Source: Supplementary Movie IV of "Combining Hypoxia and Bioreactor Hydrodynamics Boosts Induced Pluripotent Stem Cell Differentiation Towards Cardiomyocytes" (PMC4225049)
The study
The authors differentiate mouse induced pluripotent stem cells (transgenic αPIG line) into cardiomyocytes as floating aggregates in stirred tank or WAVE (rocking) bioreactors, varying oxygen and agitation. The line carries puromycin resistance and eGFP under the cardiac α-MHC promoter, so cardiomyocytes can be selected with puromycin.

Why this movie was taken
It is part of the functional testing of the cells made in the WAVE bioreactor. Puromycin-selected aggregates were dissociated and the cells plated in flat culture, then loaded with Rhod-3, a cell-permeant calcium indicator dye (red, brighter when calcium rises), and imaged live by confocal microscopy. Single panel, red channel only; no drug treatment is mentioned for this movie. Taken at 200X magnification; 300 frames. No clock or scale bar is shown, and the frame interval is not given.

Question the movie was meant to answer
Does intracellular calcium change over time in these cells, with what pattern, and how do different cells in the field compare?

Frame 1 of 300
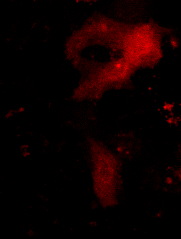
These are mouse iPSC-derived cardiomyocytes, freed from their puromycin-selected aggregates and attached to a flat surface, where Rhod-3 reports free calcium inside each cell. In cardiomyocytes generally, an action potential opens L-type calcium channels, the entering calcium triggers further release from the sarcoplasmic reticulum through ryanodine receptors, and the rise switches on the myofilaments; SERCA and the sodium-calcium exchanger then clear it so the cell relaxes. Immature cells like these often fire spontaneously, and touching cells can share excitation through gap junctions. The recording will test whether calcium cycles without added drug, and whether neighbours and separated cells keep the same rhythm.

At this moment two loaded territories are visible: a spread, branching mass, probably several cells in contact around an unlabelled gap, and a separate elongated cell below it. Rhod-3 fills both diffusely, as expected for a cytosolic indicator, and is strongest in the broad end of the upper mass. That region may be caught in a calcium rise, but it could equally be thicker or hold more dye, so one frame cannot separate systole from diastole. The small bright specks outside the cells are probably debris or trapped dye, and the puncta within them may be dye held in organelles.

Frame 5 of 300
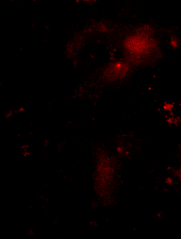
The cardiomyocytes are clearing calcium from their cytosol: frame 1 caught them at the crest of a beat, just as the decline was about to begin. By frame 5 Rhod-3 in the thin arms has lost about 70–80% of its signal, and the elongated cell about half, while the outside specks hold steady, which argues against bleaching or focus drift. SERCA pumping calcium back into the sarcoplasmic reticulum, helped by sodium-calcium exchange, is the likely cause, and would let the myofilaments relax.

The rounded centre of the broad end behaves differently. It still brightens from frame 1 to 2 while the cytoplasm around it is already fading, and then stays bright as the arms empty; the middle of the elongated cell does the same. These are probably nuclei. In human stem-cell-derived cardiomyocytes nuclear calcium likewise starts with the cytosol but rises and decays more slowly (PMC6466844). A second rounded centre in the mass suggests at least two cells there.

Both territories decline together, with no visible sweeping front. A faint haze between them also fades, so a thin or poorly loaded cell may connect them electrically. Without seeing the upstroke, shared excitation remains a guess.

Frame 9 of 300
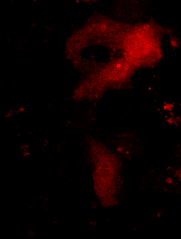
The cardiomyocytes fire a new calcium transient without added drug, so calcium is cycling rather than simply draining away. After resting at its diastolic low near frame 7, Rhod-3 signal makes most of its climb between frames 8 and 9 throughout the branching mass and the elongated cell, far faster than the preceding decay. That asymmetry fits an action potential triggering ryanodine-receptor release almost everywhere at once, followed by slower pumping. The outside specks stay constant, ruling out an illumination change.

A local release precedes the beat. At frame 7 a small spot on the outer side of the broad end brightens while the arms and elongated cell are still at their lows, and by frame 8 it is about 70% brighter than at frame 6, with the arms just starting to rise. This could be late-diastolic leak from the sarcoplasmic reticulum near a pacemaking site, or stray release that happened to come just before the beat.

Both territories then surge in the same frame, along with the faint haze between them, strengthening the case for electrical coupling through a poorly loaded cell; coincidence remains possible from one beat. The thin arms and the cytoplasm around the rounded centres gain most in proportion, reducing the centres' earlier contrast, as expected if these are nuclei lagging behind the cytosol.

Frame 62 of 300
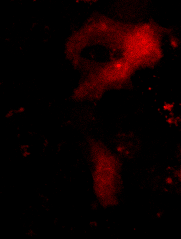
The cardiomyocytes keep cycling calcium in full beats with a slightly uneven rhythm. Beats since frame 9 come about 6.8 to 7.9 frames apart, averaging 7.5, with the shortest interval early on, before the beat peaking at frame 24. Rhod-3 returns to nearly the same peak and low each time. Each cell is therefore probably clearing as much calcium per beat as it releases or admits, with little sign of store depletion, overload or dye loss.

The elongated cell follows the branching mass on every beat, including the early one, trailing it by only about a tenth of a frame. Independent pacemakers would tend to drift apart, so electrical coupling is now more likely than chance, although the link is unseen.

Calcium falls over about four to five frames, lingers low, then climbs over one or two. On the first rising frame of this beat, 61, the arms and outer cytoplasm have made over half their rise but the rounded centres only about a third, and the centres catch up at 62, supporting nuclear lag. The broad end shows no marked spot before this beat. Before the previous one, however, at frame 52, a small patch at its outer margin brightened a frame ahead of the arms, so local release in late diastole occurs again but not visibly on every beat.

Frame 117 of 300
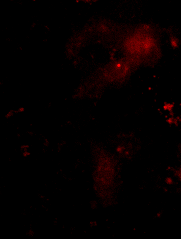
The cardiomyocytes have slowed for a few beats and are just beginning another release. Beats that came about 7.5 to 7.7 frames apart stretched to about 8.7 for two intervals, around frames 76 to 93, and then settled near eight. Peaks stay close to frame 62, so calcium recycling has held while pacing wandered.

During the two long intervals the broad end releases calcium locally before the cells beat. At frame 84 a patch on its outer side brightens by over 60% in one frame while the arms and elongated cell are at their lows. A weaker flash in the same area at frame 92 partly fades at 93 before the general upstroke at 94. A flash that fades without an immediate beat suggests local sarcoplasmic release rather than the foot of an action potential. In mouse embryonic stem-cell-derived cardiomyocytes the late diastolic depolarization is accompanied by rising calcium (PMC3883750), so such release could help pace the cells, though one preceding a long interval need not.

At frame 117 the same area flashes again, but here both arms and the outer cytoplasm have also made about a seventh of their rise and the elongated cell roughly half that fraction. The mass therefore starts nearly as a unit, with the elongated cell a fraction of a frame behind. The rounded centres have barely gained, again as lagging nuclei would.

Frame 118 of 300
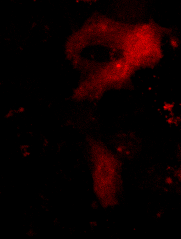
The cardiomyocytes complete the main upstroke of the beat that was only starting at frame 117. Within one frame, Rhod-3 rises through the broad end, both arms and the elongated cell, while the outside specks hold steady. So large a jump, with no visible front, fits an action potential triggering ryanodine-receptor release at many sites rather than a slow calcium wave spreading by diffusion.

The elongated cell catches up within this frame, so any lead by the broad end is brief and cannot identify a pacemaker. Faint haze between the two territories and beyond the mass also brightens, suggesting that poorly loaded cells share the beat, probably through electrical coupling, though out-of-focus light could contribute.

The arms and outer cytoplasm gain most, erasing much of the rounded centres' contrast. In the elongated cell, a bright middle gives way to a slightly darker patch inside brighter cytoplasm, probably its nucleus filling late, which extends the nuclear-lag reading to this cell.

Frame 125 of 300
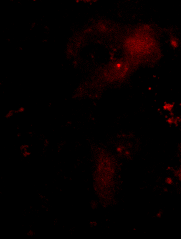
The cardiomyocytes clear one beat's calcium and begin to release the next, returning by frame 125 to the phase seen at frame 117, so the eight-frame rhythm holds. After the peak cytosolic Rhod-3 falls without a plateau, steeply over about three frames and then more slowly to a low at frame 124. This shape fits SERCA and sodium-calcium exchange working fastest while calcium is high. The arms and outer cytoplasm empty first, while the rounded centres brighten a little further at 119 before fading, as nuclei still filling from the cytosol would.

At frame 125 both arms and the outer cytoplasm of the broad end have each made about a seventh of their rise, and the elongated cell a little over half that fraction. The mass thus starts together, and the broad end looks earliest only because it is brighter. No separate local flash precedes this beat. The small offset of the elongated cell could be a conduction delay, slower filling of its thick middle, or a scan-timing difference.

The trapped puncta inside the mass hold their positions through the transient, so any contraction is too small to see here, perhaps because the cells are firmly attached or their myofilaments are immature.

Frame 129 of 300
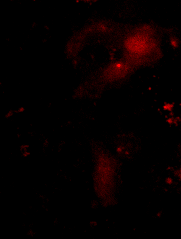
The cardiomyocytes fire one full calcium release and are partway through clearing it. Rhod-3 jumps through the mass and the elongated cell together at frame 126, then their cytosol falls over the next three frames without a plateau. The faint haze around them brightens and fades with the same beat, again consistent with coupling to poorly loaded neighbours.

This beat gives direct evidence for nuclear lag. From frame 126 to 127 the cytoplasm around the broad end's rounded centre dims by about 15%, while the centre itself still brightens; the middle of the elongated cell does the same. By frame 129 the periphery has lost more than half its signal and the centre only about a fifth. At the foot of the upstroke, frame 125, the reverse holds: the surrounding cytoplasm gains while the centre does not. Thickness and dye load are unchanged between these frames, so they cannot explain opposite changes. In adult ventricular myocytes calcium enters the nucleus largely by diffusion through its pores, which delays the nuclear rise (PMC6373492), and it must diffuse out again before SERCA can take it up (PMC10046765). The same route would explain the late filling and emptying here.

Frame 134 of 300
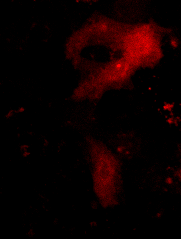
The cardiomyocytes finish draining one calcium transient and fire the next, with upstrokes at frames 118, 126 and now 134. Such regular spacing with no stimulus mentioned fits spontaneous pacing, though outside pacing cannot be excluded by imaging alone. Clearance slows as calcium runs low: Rhod-3 falls only gently to a minimum near frame 132, as expected when SERCA and the exchanger have less calcium to move.

At frame 133 signal returns to the outer cytoplasm of the broad end and, faintly, to both arms, while the elongated cell changes little. The early gain therefore spans the mass, which weakens the idea of a pacemaking spot confined to the broad end. The broad end's rounded centre does not gain with its surroundings, again as expected of a late-filling nucleus.

By frame 134 both territories are bright, and a darker oval reappears in the elongated cell, probably its nucleus. Faint signal between the lower arm and that cell's tip rises too, placing a possible poorly loaded bridging cell there.

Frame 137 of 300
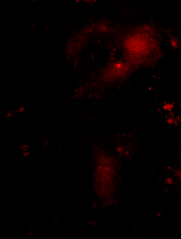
The cardiomyocytes are taking calcium back out of the cytosol after the frame 134 release. Rhod-3 in the arms and outer cytoplasm falls in every frame to 137, with no plateau and no second release, much like the decay over frames 126–129. This repeatability suggests that SERCA and sodium-calcium exchange are handling a similar load each beat.

The nuclei again run late. From 134 to 135 the broad end's rounded centre still brightens while the cytoplasm around it loses nearly a fifth of its signal, and only then does it decline. The elongated cell shows the same pattern within this beat: its darker oval at frame 134 gains as the surrounding cytoplasm fades, and by 137 the middle is brighter than the dimming ends and edges. Thin edges would look dim first anyway, but thickness alone cannot turn a dark oval bright, so a nucleus that fills and empties late fits better.

Both territories decline together, and the faint signal between them fades almost completely, consistent with a poorly loaded bridging cell sharing the beat. Cell outlines and trapped puncta show no clear contraction.

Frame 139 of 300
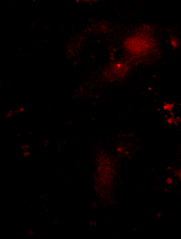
The cardiomyocytes enter the slow tail of relaxation, with most of this beat's calcium already cleared. Rhod-3 drops clearly from frame 137 to 138 but only slightly to 139, again as expected when SERCA and sodium-calcium exchange have less free calcium to move. No local flash or travelling wave interrupts this decline, unlike the flashes in the broad end before some earlier beats, so stray release is not constant. Brief sparks would be missed.

The arms have nearly emptied, and as the cytoplasm around the lower rounded centre drains, that centre becomes a distinct oval. The broad end's centre also outlasts its surroundings. Both fit nuclei losing calcium late, although this phase alone cannot exclude thickness or extra dye.

The elongated cell dims in the same frames, its middle still slightly brighter than its ends. Neither territory has begun another upstroke, which the eight-frame rhythm would place near frames 141–142.

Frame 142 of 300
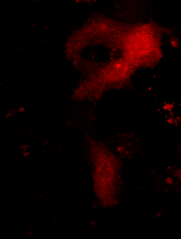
The cardiomyocytes finish relaxing and fire the beat predicted after frame 139. Calcium bottoms out at frame 140, begins rising at 141 and surges through both territories at 142, a little under eight frames after the last upstroke.

A small patch at the outer margin of the broad end brightens at frame 140, while the arms and the elongated cell are still at their lows. Local release occurred at the same place about a frame before the upstrokes that followed frames 52 and 108, so this is probably real late-diastolic release rather than flicker. It may come from a pacemaking site, but most beats start without a visible flash there, so it is not required.

At frame 141 the arms and outer cytoplasm of the mass have all made about a third of their rise and the elongated cell about a fifth. The mass therefore starts together and the elongated cell lags by a fraction of a frame, as expected if the two are coupled. The foot is more advanced than at 133, showing that this beat came slightly early relative to the frames.

At frame 141 the broad end's centre lags the cytoplasm around it and brightens strongly only at 142, again fitting a late-filling nucleus. The faint signal between the lower arm and the elongated cell returns too.

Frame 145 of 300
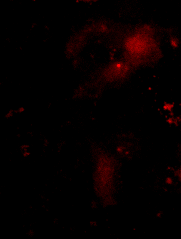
The cardiomyocytes are clearing the frame 142 release. Rhod-3 falls at every step to 145 in both the mass and the elongated cell, with no plateau or second rise, much as it did over frames 134–137. SERCA and sodium-calcium exchange are therefore probably removing a similar load on each beat.

The broad end empties from its outer flank inward. At 142 it is bright almost to its margin, but by 145 the signal has retreated to a rounded, off-centre region beside the gap. The lower arm likewise drains around its oval centre, and the elongated cell keeps its middle brighter than its ends. All three again fit nuclei losing calcium late, with thickness perhaps adding to the contrast.

The gap stays dark at the peak, when the surrounding cytoplasm outlines it sharply, and loses its border only as that cytoplasm drains. It is therefore more likely a cell-free space, or a non-responding or unloaded cell, than a nucleus, since the presumed nuclei here do fill.

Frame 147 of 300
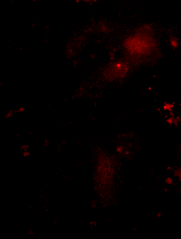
The cardiomyocytes pass into the slow tail of relaxation, eight frames after the same phase at frame 139. Rhod-3 keeps falling through 146 and 147 in the mass and the elongated cell, in smaller steps than just after the peak, and no local release interrupts the decline. The sarcoplasmic reticulum is therefore probably refilling quietly for another beat.

The arms are nearly empty, and draining cytoplasm leaves the lower centre as an oval with a fairly crisp edge, where at 145 it still blended into its arm. A crisp border suits a nuclear envelope better than a gradual change in thickness. The bright punctum at its upper edge is probably dye concentrated in an organelle or deposit, but it is saturated in the recording, so its steadiness cannot show whether its calcium cycles.

The broad end's centre stays brighter than the lower oval, but Rhod-3 is a single-wavelength dye, so this may reflect loading or thickness rather than higher calcium. The elongated cell dims in step, with its ends fading most.

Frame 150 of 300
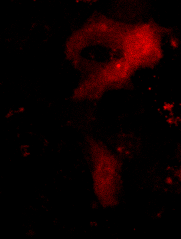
The cardiomyocytes reach the bottom of relaxation and fire again, with the main upstroke at frame 150, about eight frames after the last. Rhod-3 dips slightly to 148, returns weakly to the arms and outer cytoplasm of the mass at 149, then surges through both territories at 150. The elongated cell gains little at 149, less than it did at 141, so the suggestion that sampling was drifting steadily through the beat is weakened; small beat-to-beat timing differences fit better.

The foot of this beat supports nuclear lag. From 148 to 149 the cytoplasm around the broad end's centre gains about a quarter, while the centre stays at its low, its core perhaps dimming by a percent or two. The lower centre and the middle of the elongated cell are also nearly flat. Calcium has therefore begun to rise in the cytosol before it rises in the nuclei. The change in the centre is too small to call a true opposite movement; the clearer evidence is the centre brightening while cytosol fell, at 126–127 and 134–135. At 150 the elongated cell again shows a darker oval, its likely nucleus.

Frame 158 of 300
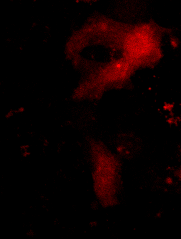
The cardiomyocytes clear one calcium load and fire again, this time slightly early, about 7.4 frames after the last upstroke. By frame 157 Rhod-3 has already returned strongly to the mass and clearly to the elongated cell, whereas the previous foot, at 149, was only a weak gain. Frame 158 therefore catches a later phase than 150. Ordinary pacemaker variation could explain one early beat. A small patch on the outer side of the broad end brightened at 155, before the arms began to rise, so local release may again have preceded the beat.

At 157 the arms have made about 70% of their rise but the rounded centres only 40–50%, and from 157 to 158 the centres brighten markedly while the arms add less. The elongated cell now has a bright middle instead of the dark oval seen at 150. Both fit nuclei filling after cytosolic release has nearly peaked.

The elongated cell is also still rising at 158. It may trail the mass slightly, but by a small fraction of a frame, so both territories keep the shifted rhythm, as coupled cells would.

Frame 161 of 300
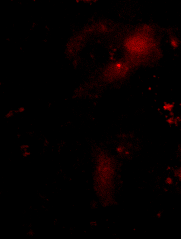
The cardiomyocytes are pumping the early beat's calcium back out, and both territories start relaxing together. The elongated cell was still rising at frame 158 but falls with the mass by 159, so any lag behind the mass is under a frame or so, in keeping with coupling.

Rhod-3 drops steeply through 160 and by less to 161, the slowing expected as SERCA and sodium-calcium exchange run short of free calcium. By 161 the arms are nearly drained and the lower centre already stands out as an oval, whereas at 145, three frames after its upstroke, it still blended into its arm. Relaxation is therefore further along, supporting a genuinely earlier beat. The broad end again drains from its outer flank, leaving its likely nucleus brightest.

Beside the elongated cell, a faint rounded patch with puncta also dims slightly over these frames. Its change is small in absolute terms but follows the beat, so it is probably a thin or poorly loaded cell that shares the rhythm, its puncta holding trapped dye. Debris outside the cells shows almost no such change, so glare from the bright cells is an unlikely explanation.

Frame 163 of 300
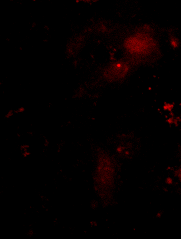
The cardiomyocytes are in the slow tail of relaxation, with cytosolic calcium close to its diastolic low and no new release yet. Rhod-3 falls only a little at each step to 163 in both the mass and the elongated cell, as the remaining calcium is probably returned to the sarcoplasmic reticulum or exported. The early beat has not led into an immediate extra one, which argues against a burst of premature firing.

As the arms fade almost to background, the lower centre's interior also empties, leaving a slightly brighter rim on the side toward the broad end. Calcium is still falling here, so that rim is probably not new cytosolic release; it may be dye held in perinuclear organelles. The rim therefore says little about nuclear filling, whereas the interior brightening late and fading late does.

The faint patch beside the elongated cell has reached its own low along with that cell, its constant puncta now making up most of what is visible.

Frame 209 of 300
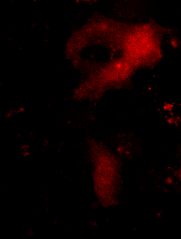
The cardiomyocytes now beat slightly faster. Since the early beat at 157 the intervals have run from about 7.0 to 7.7 frames, averaging 7.3, against about eight through frame 150. Shorter and longer intervals tended to alternate at first, so this is a modest, uneven speeding rather than a new fixed period. Warming, light exposure or ordinary pacemaker variation could cause it.

Release and clearance keep up with the shorter cycle: Rhod-3 peaks at similar levels at 202 and 209, and the arms still nearly empty by 207, so calcium is not visibly accumulating between beats.

The elongated cell follows the mass at the new pace on every beat, rising at 208 and again at 209. Staying locked through a rate change makes electrical coupling more likely, or a shared external pacer. At 208 the arms have made over three quarters of their rise but the rounded centres only a little over half. The centres then gain most on the second rising frame, consistent with nuclei filling late.

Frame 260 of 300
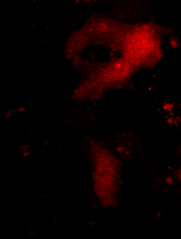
The cardiomyocytes still release and clear calcium in full beats, with no sign of rundown since frame 209. Rhod-3 peaks at frame 252, falls to a low at 258, then climbs over 259 and 260 to about the same level as at 209. The arms again nearly empty, so the sarcoplasmic reticulum is probably refilling well and neither calcium overload nor major dye loss is evident.

The faster rhythm persisted and then eased. Six beats after 209 came about 7.0 to 7.3 frames apart, in one of the steadiest stretches so far, and the latest interval lengthened to about 8.2. The sustained short intervals show that the speeding seen by 209 was real, and the single long one shows that the pacemaker still varies from beat to beat.

The elongated cell shares every beat, including the delayed one, as coupled or commonly paced cells would. At 259 the broad end's periphery has made nearly 60% of its rise and its centre less than 40%; the centre brightens markedly at 260, again fitting a late-filling nucleus.

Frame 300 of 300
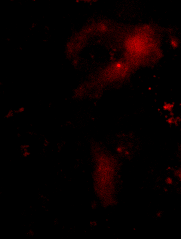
The cardiomyocytes end the recording still beating and are partway through clearing another full calcium release. Rhod-3 drains to a low at frame 296, climbs over 297 and 298 to about the level of frame 260, then falls again through 300, so stores and dye have held up with little visible rundown.

Beats since 260 have come about 7.2 to 8.0 frames apart, averaging 7.6. The pace is therefore slower than the stretch from 201 to 251 and close to that of the first beats, so the rhythm wanders rather than accelerating for good. Without a frame interval it cannot become a beat rate.

The elongated cell rises and falls with the mass, and faint signal between them peaks at 298. Dozens of beats in step favour electrical coupling, although a shared external pacer remains possible. The dim patch beside the elongated cell also gains and loses a little signal with this beat, and so does the haze beyond the mass, so poorly loaded cells probably share the rhythm too.

At 297 cytoplasm around the broad end's centre has made over 40% of its rise and the centre under a third; it catches up at 298 and outlasts its surroundings by 300, as a lagging nucleus would.

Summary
These iPSC-derived cardiomyocytes repeatedly raise and clear cytosolic calcium. From other work, each upstroke probably reflects an action potential that opens L-type channels and triggers ryanodine-receptor release; SERCA and sodium-calcium exchange then clear the calcium. Rhod-3 shows the cycle, not these molecules.

Frame 1 catches the crest of a beat, and 39 more follow, 7.6 frames apart on average. Each rises within one or two frames, falls over about five, and has no plateau; cytosolic signal halves about two frames after its peak. Intervals ranged from about 6.8 to 8.7 frames: about 7.5 early on, longest around frames 76–93, about eight to 150, 7.0–7.7 from 157 to 251, then about 7.6 on average. The rhythm wandered rather than making one lasting acceleration. Peaks and lows barely change over the movie, arguing against rundown or calcium overload. No contraction was visible, although monolayers from the same bioreactors contract visibly in the paper's Movie III; firm attachment, immature myofilaments or calcium buffering by the dye could explain this. Without a frame interval no beat rate can be given.

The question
The movie answers most of it. Calcium changes over time in repeated, rhythmic but not perfectly regular transients. The branching mass and the elongated cell share every beat, including early and late ones, with the elongated cell trailing by only about a tenth of a frame. Dim regions pulse in step too: the haze between the territories, haze beyond the mass, and a faint patch beside the elongated cell. Debris does not, so these are probably thin or poorly loaded cells, and more cells beat than the two bright territories. The arms lose about four fifths of their signal each beat, whereas the rounded centres lose only about half. Coupling is likely but unproven, because a shared external pacer is not excluded. Absolute calcium cannot be compared between cells with this single-wavelength dye.

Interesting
Probable nuclei lag the cytosol. At 126–127 and 134–135 the broad end's centre brightens while surrounding cytoplasm already dims. The centres peak about half a frame late and take about a frame longer to fall halfway, in both centres of the mass and in the elongated cell. Other stem-cell-derived cardiomyocytes show the same delayed kinetics, attributed to calcium diffusing in from the cytosol (PMC6466844). Confidence is high for the lag, fairly high for nuclear identity. A DNA stain and fast line scans would test it.

The broad end sometimes releases calcium locally before a beat. Focal flashes appear near frames 7–8, 52, 84, 92, 108, 117 and 140, on its outer side and nearly always within two frames of the next upstroke; none as clear appeared in the arms or elongated cell. The strongest fell in the two longest intervals, and the one at 92 partly faded before the beat. This could be stray sarcoplasmic release or calcium-clock pacemaking: in mouse stem-cell-derived cardiomyocytes ryanodine and an IP3-receptor blocker both slow spontaneous beating (PMC6042741). Confidence is fairly high that the flashes are real, low that they drive beats. Faster imaging with those blockers would help.

The separated elongated cell keeps time with the mass, while faint signal between them pulses too, possibly from a poorly loaded bridging cell. Confidence is moderate. Connexin-43 staining, a gap-junction blocker or laser cutting of the bridge would test it.

